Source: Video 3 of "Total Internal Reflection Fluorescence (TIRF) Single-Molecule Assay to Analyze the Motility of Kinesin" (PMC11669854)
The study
A methods paper on single-molecule assays of purified kinesins. Labelled microtubules made from porcine brain tubulin are fixed to a coated coverslip, fluorescent motors are added with ATP, and TIRF microscopy, which excites only a thin layer at the glass, is used to measure velocity, run length and landing rate.

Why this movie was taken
It is an example recording of a point mutant, E412K, of truncated C. elegans UNC-104 (kinesin-3; residues 1-653, cargo-binding domain deleted), to be compared with the same truncation without the mutation. This is a cell-free assay. Single panel, two merged channels: microtubules (far-red dye, apparently shown cyan), imaged once at the start, so their picture is not live; and motors tagged with sfGFP (apparently the green to yellow spots), imaged with 488 nm excitation at 10 frames per second. Playback is 5× speed; no clock is printed. Room temperature. White scale bar 10 µm.

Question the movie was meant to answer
How often do the mutant motors appear on the microtubules, and how do they behave there?

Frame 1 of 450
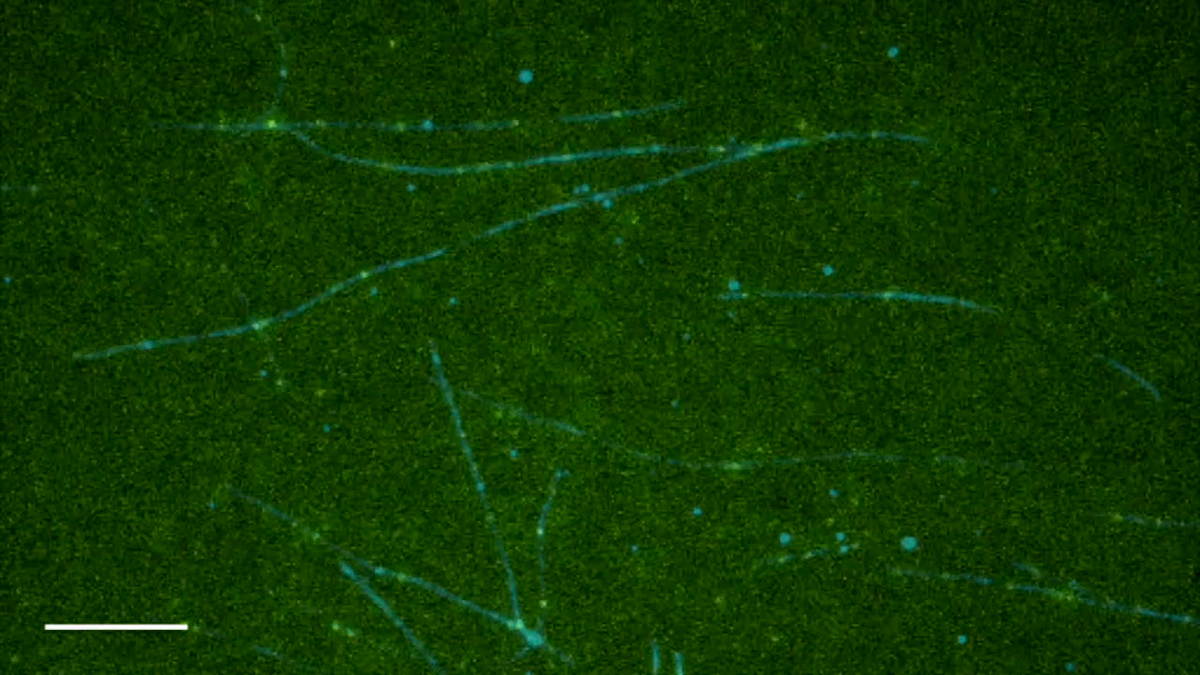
The system is a reconstituted transport track. Microtubules lie fixed to glass, and sfGFP-tagged UNC-104(1-653) E412K motors in solution can land, step and detach using ATP. UNC-104 is a kinesin-3 that carries synaptic vesicle precursors toward microtubule plus ends in worm axons. In other work, two motor heads paired as a dimer step processively, while a positively charged loop helps them hold tubulin's acidic tails. Those studies also indicate that UNC-104 folds into an autoinhibited state and that E412K, in a coiled-coil region beside the motor domain, loosens that inhibition. Cargo binding is deleted here, so the assay probes the motor's own restraint: if E412K relieves it, motors should land more often than the unmutated truncation.

At this moment motors already occupy the tracks, as discrete sfGFP spots scattered along several microtubules, some near filament crossings, with long stretches bare. Occupancy therefore looks sparse enough to follow individual spots. A few spots lie off any clear filament, probably on faint microtubules or stuck to glass; the round bodies in the tubulin channel are probably tubulin aggregates, not motors. One frame cannot separate walking from paused or stuck motors, nor show filament polarity.

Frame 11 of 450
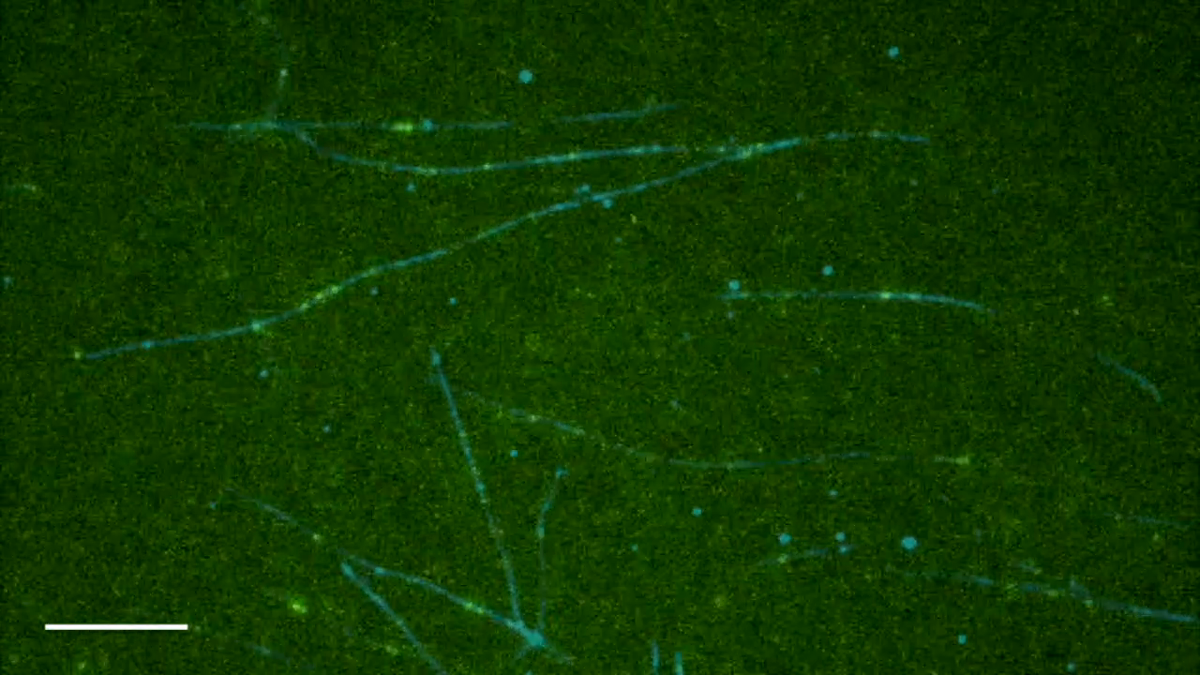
UNC-104 E412K is walking from the outset, so the mutant is active rather than just bound. sfGFP spots step along many of the filaments at once, each covering about 3 to 4 µm in these ten frames: outward along the upper horizontal microtubule toward its free tip, along the curved filament below it, and up the small curved filament beside the straight, steep one, where a spot reaches the upper tip. Stuck or diffusing protein would not advance so steadily one way. UNC-104 is known to move toward plus ends, so each run also shows which end is plus. A spot that seems off any filament shifts by a similar amount and is probably walking on a very faint microtubule.

Other motors hold position, such as the one midway along the isolated filament, presumably paused, tightly bound or not paired into working dimers. Walkers and stationary motors therefore share tracks, as expected if E412K frees many, but not all, motors from autoinhibition; only the unmutated truncation can show an increase.

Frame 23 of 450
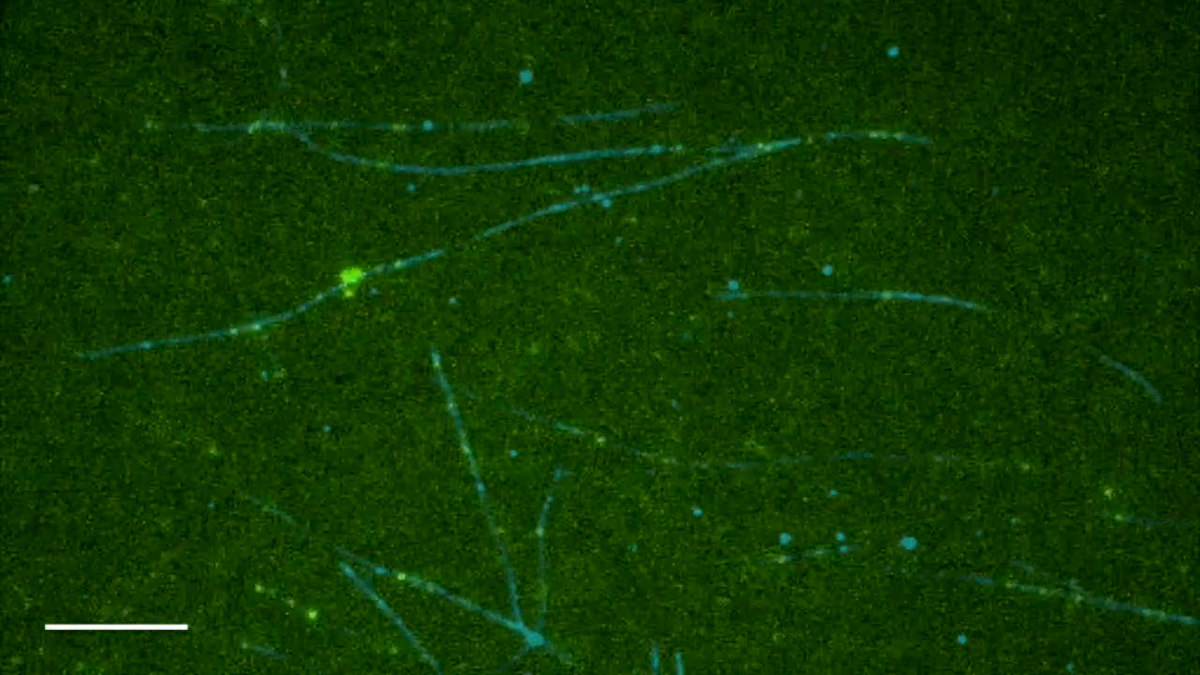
E412K motors keep stepping while a large cluster, probably many motors stuck together, appears at the long diagonal microtubule. The cluster is far larger and brighter than any single spot and was absent one frame earlier, so it came from solution rather than walking in. It may be touching glass beside the track and should not be counted as one motor.

The single motors show the real traffic. On the upper horizontal microtubule a spot walks about 4 µm outward and reaches the free tip, fitting arrival at the plus end. On the long curved microtubule that begins near the upper tip of the straight, steep one, a motor on the far stretch steps steadily outward. On the long diagonal filament, motors move toward its lower end. The seemingly off-filament spots now form a row along one line, and motors do walk there, which strengthens the case for a very faint microtubule. Motors on the isolated filament and partway down the straight, steep one have not moved, so walking and immobile binding coexist.

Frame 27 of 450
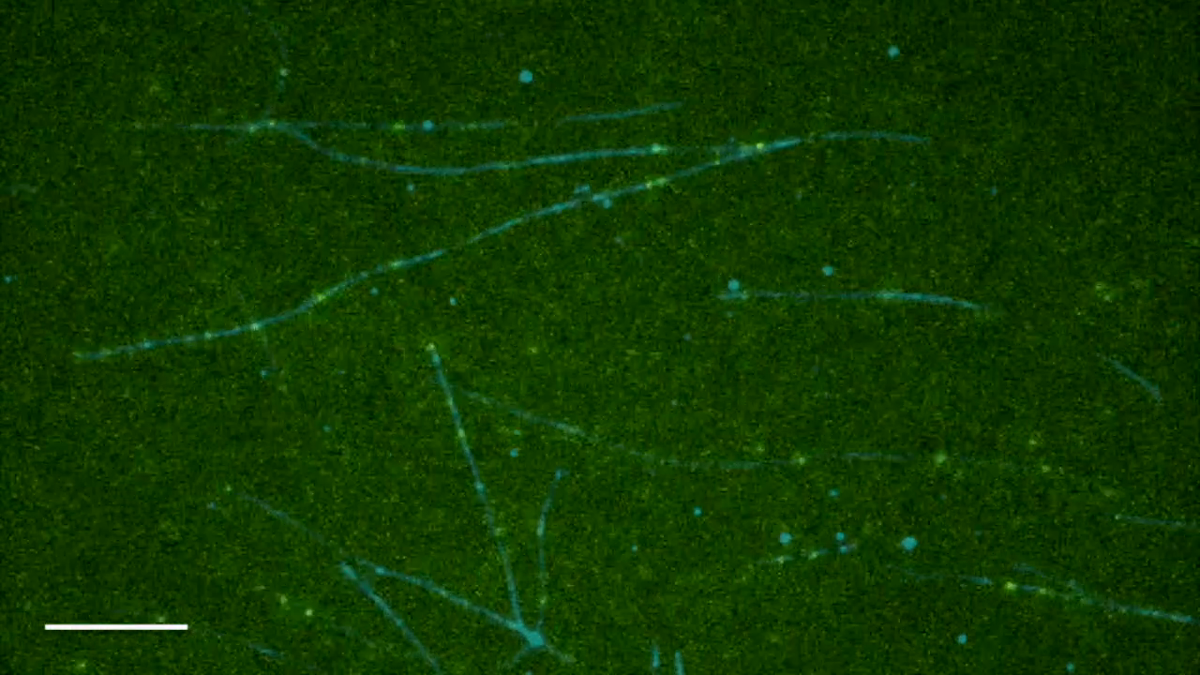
The motors continue their runs through this brief interval, each advancing only a micrometre or so. On the far stretch of the long curved microtubule the same E412K motor carries on outward, and on the long diagonal filament others move toward its lower end. A spot has appeared at the upper tip of the straight, steep microtubule as motors walk up this filament, so the tip signal is best read as arrival at the plus end rather than binding there from solution.

The large motor cluster did not stay: it is gone from the long diagonal microtubule by the next frame, so it was a passing aggregate that briefly entered the thin excitation layer. Bleaching is unlikely to erase something so bright so suddenly. Stationary motors persist alongside the walkers, including one near where the cluster sat, the one midway along the isolated filament and one partway down the straight, steep filament. Long binding in place is therefore a separate behaviour from walking, not just a slow version of it.

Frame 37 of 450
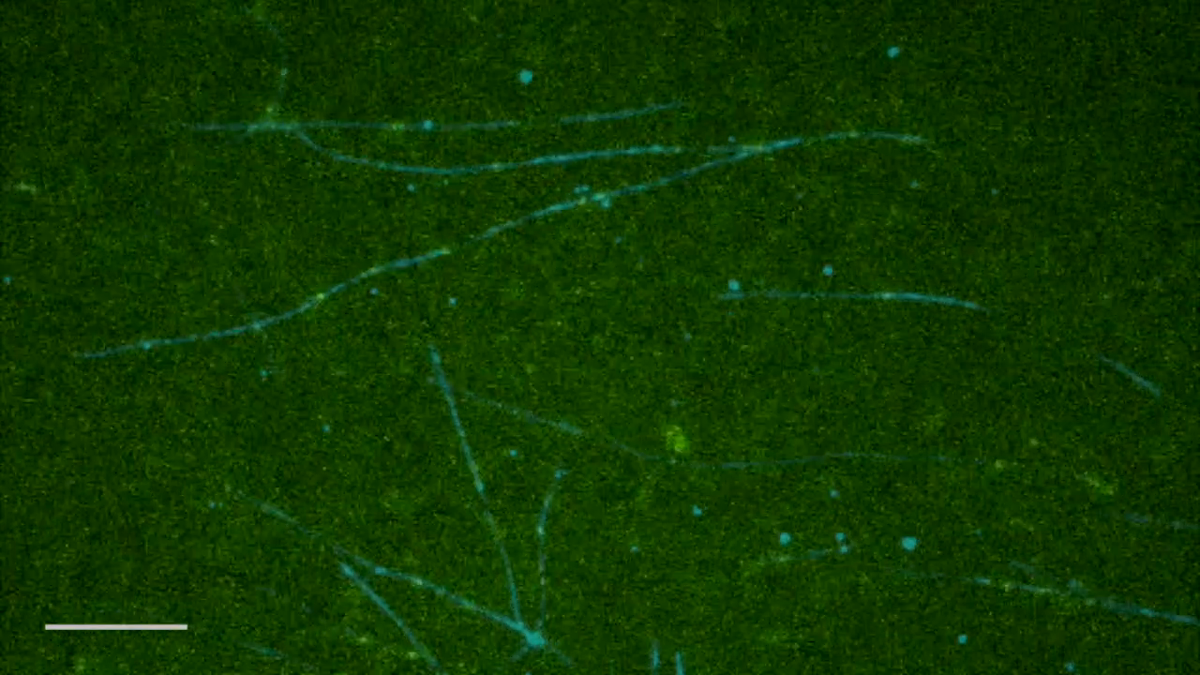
E412K motors make long directed walks here. On the far stretch of the long curved microtubule one motor steps outward by about 3 to 4 µm, continuing the run already under way; on the long diagonal filament another covers a similar distance toward the lower end, and one travels along the upper curved filament toward its near end. On the straight, steep microtubule motors walk up to the upper tip and then leave it. Each filament carries traffic in one direction only, as a plus-end motor should give. The isolated filament's motor and the one at the bend of the long diagonal filament hold their places throughout.

Large clusters strengthen the passing-aggregate reading. One shows beside the long diagonal microtubule for only a frame or two at a time, and another hovers close to the bend of the long curved microtubule without following it. Such off-track jumps suggest diffusion near the glass, not stepping. Some E412K protein is therefore probably aggregated, and these visits should not count as landings.

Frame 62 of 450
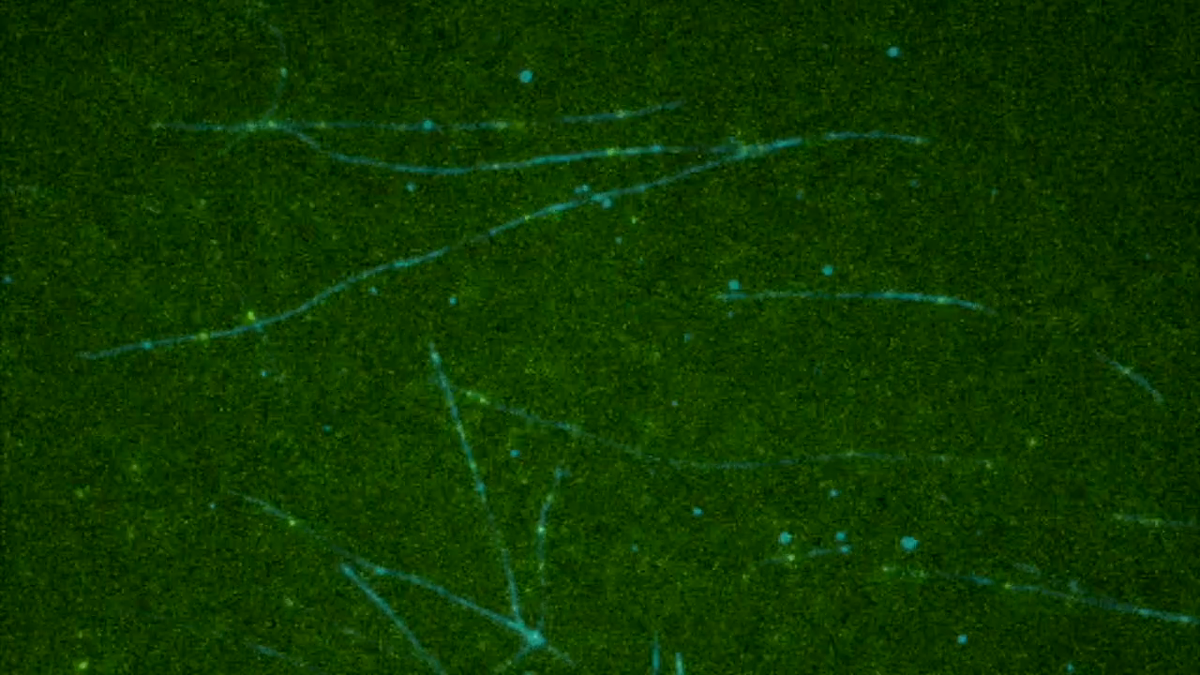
E412K motors keep walking on nearly every filament, so exchange of spots is mostly motors passing through rather than binding and letting go in place. On the small curved filament, motors step from the foot all the way to the upper tip, about 9 to 11 µm, while one motor about a third of the way down stays put. The straight, steep microtubule carries runs upward in the same way, and the long diagonal filament carries them toward its lower end. On the long curved microtubule the far-stretch motor completes a run of about 10 µm outward, and a later one starts behind it.

The cluster beside the bend of the long curved microtubule is soon gone, again fitting a passing aggregate. On the long diagonal microtubule the motor that had held near the bend disappears, through detachment or bleaching. The near end of the long curved filament is occupied repeatedly at neighbouring points, consistent with fresh landings there, though flicker of a bound motor is possible.

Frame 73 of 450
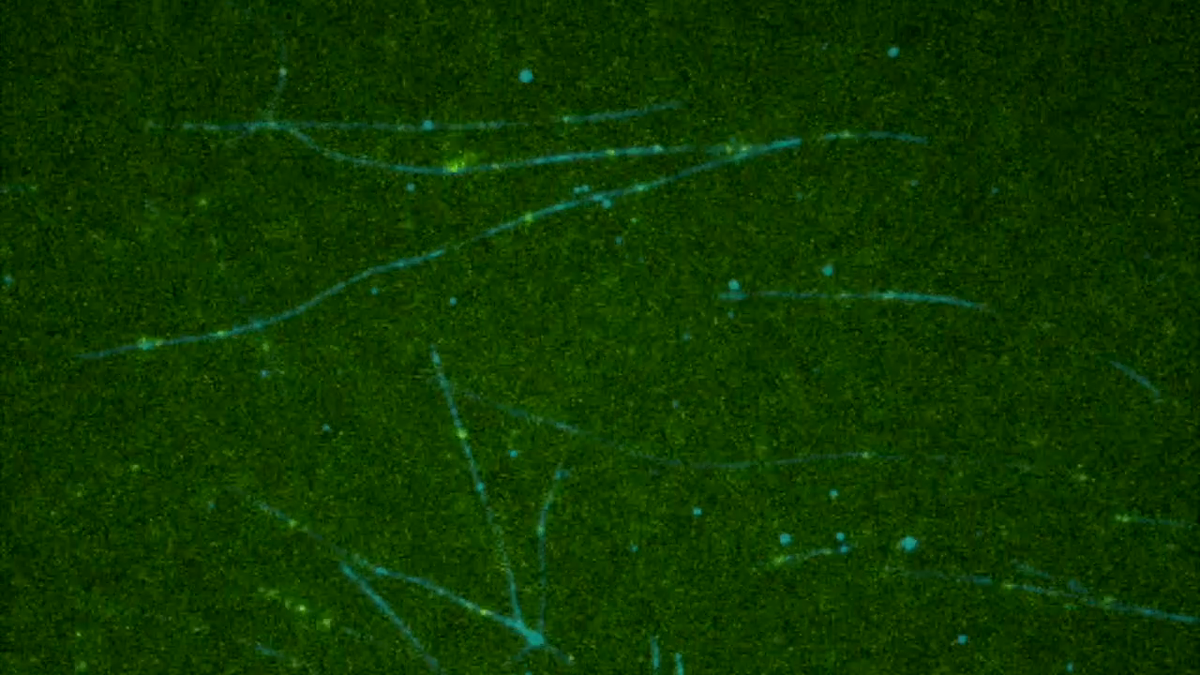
Walking and prolonged binding occur side by side in the E412K motors. On the far stretch of the long curved microtubule a motor steps outward for several micrometres and then stops, holding one place to the end of the interval: a walk that ends in a pause or block rather than detachment. On the upper horizontal microtubule a motor leaves its crossing with the curved filaments and advances steadily toward the free tip.

On the straight, steep microtubule a motor partway down that has been bound since the start brightens while holding its position. Other motors pass along that filament, so the static one is not simply sitting where the track is blocked. It could be tightly bound, inactive or unpaired; brightening suggests that another motor joined it.

A large cluster, probably aggregated motors, arrives on the upper curved filament without a visible approach along the track and is still there now. On the long diagonal filament one site beyond the bend stays bright, through a bound motor or rebinding.

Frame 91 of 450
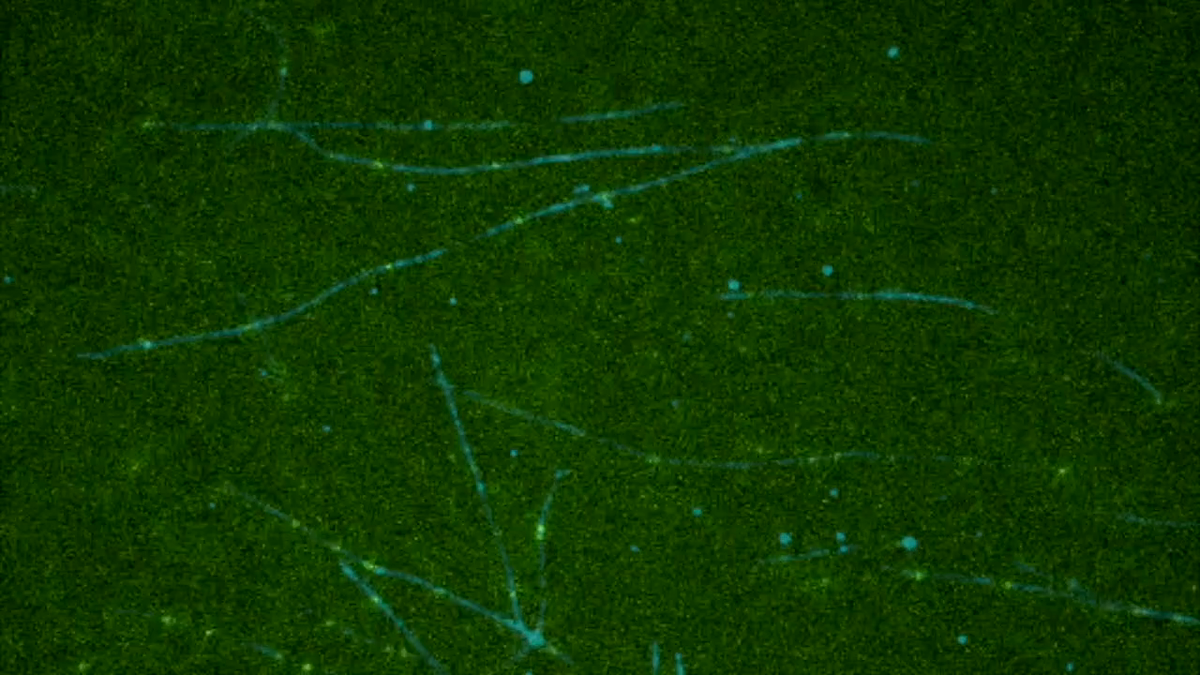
E412K motors give clear runs on neighbouring filaments. On the near stretch of the long curved microtubule a bright sfGFP spot starts close to the straight, steep filament and steps outward by about 4 µm, while others walk further along the same track, all outward. On the small curved filament the traffic goes up: motors gather at the upper tip and leave, while a motor about a third of the way down keeps its place and is not part of a run. The plus end there is the upper tip, and the brief gathering suggests that motors linger when they run out of track. On the kinked microtubule, whose inner end meets the foot of the straight, steep filament, motors walk inward.

The large cluster on the upper curved filament has gone almost at once, so it was another passing aggregate. The motor long held partway down the straight, steep microtubule also leaves. Those on the long diagonal filament include late arrivals beside others that stay in place.

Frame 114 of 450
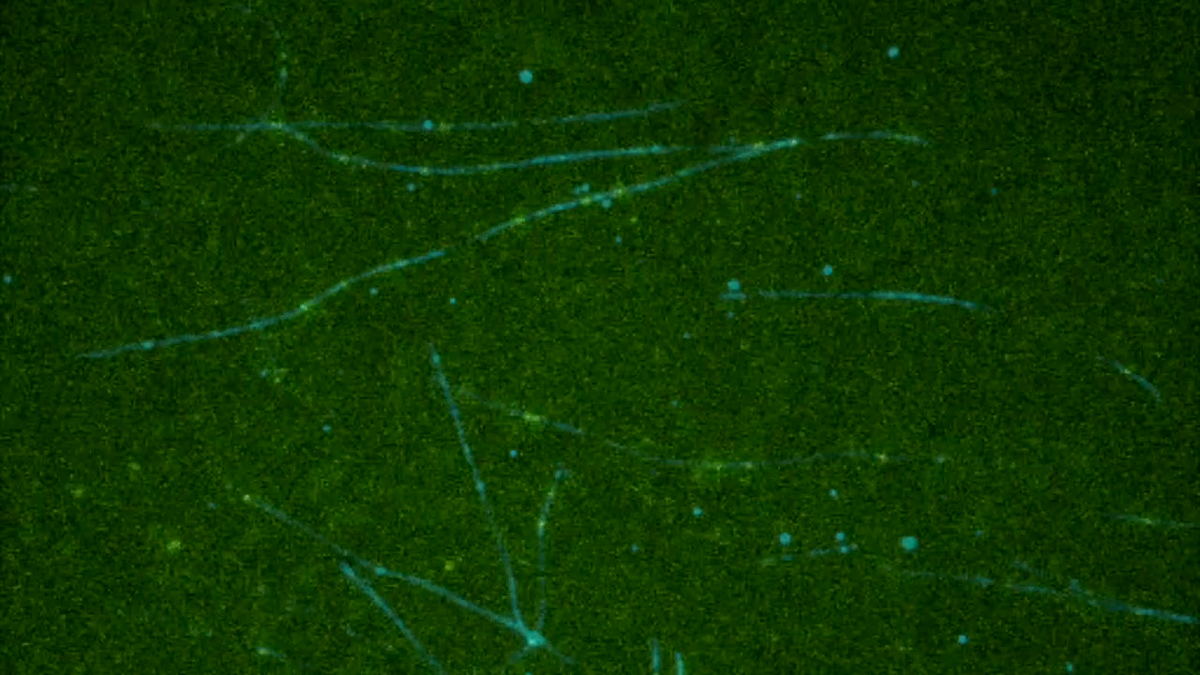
E412K motors continue to run, although some of the brightest spots are stationary. On the long curved microtubule several motors step outward one after another, one covering about 3 µm as a bright spot near the middle of the filament. On the small curved filament motors walk past or up to a static one about a third of the way down and on toward the upper tip, so the static motor does not stop the others. The upper horizontal filament carries runs toward its free tip. Traffic keeps to one direction on each filament.

The motor that walked out and stopped on the far stretch of the long curved microtubule still holds its position, a long pause at the end of a run. The kinked microtubule loses its row of motors, then gains one at its outer end that stays put. Clusters appear beside that end and beside the bend of the long curved filament, then move away or vanish, as expected of diffusing aggregates.

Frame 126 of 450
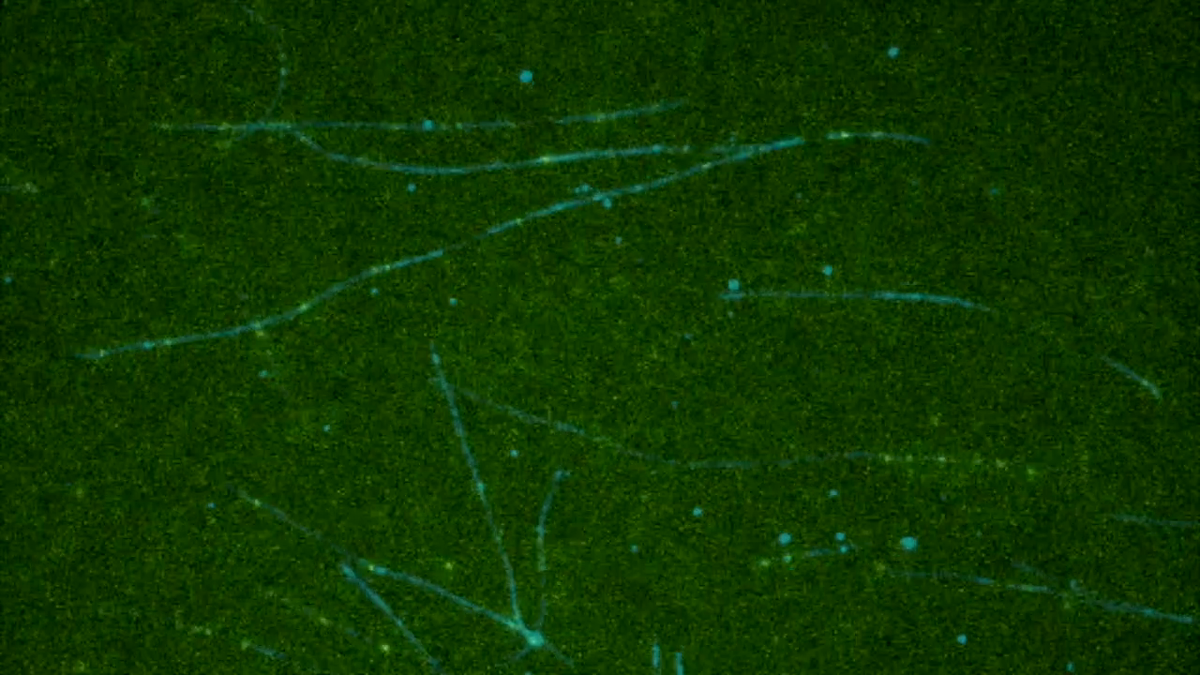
E412K motors have just collected on the far stretch of the long curved microtubule, as a row of at least four sfGFP spots. Two of them land and hold in place, one after the other; others are walkers passing outward, and one can be followed between the two held motors. The row is therefore a mixture of stationary binding and through traffic, not motors queued at the end, since open track continues beyond it.

On the small curved filament, motors riding upward arrive at the upper tip, where their combined signal flares and is then lost abruptly. This is what plus-end arrival followed by release should look like, although a cluster from solution could add to the flare. It supports the upper tip as the plus end.

Another cluster shows briefly in open space below the isolated filament, as a passing aggregate would. The crossing at the long diagonal filament's upper end also brightens for a time and then empties. Runs continue on the upper horizontal filament toward its free tip.

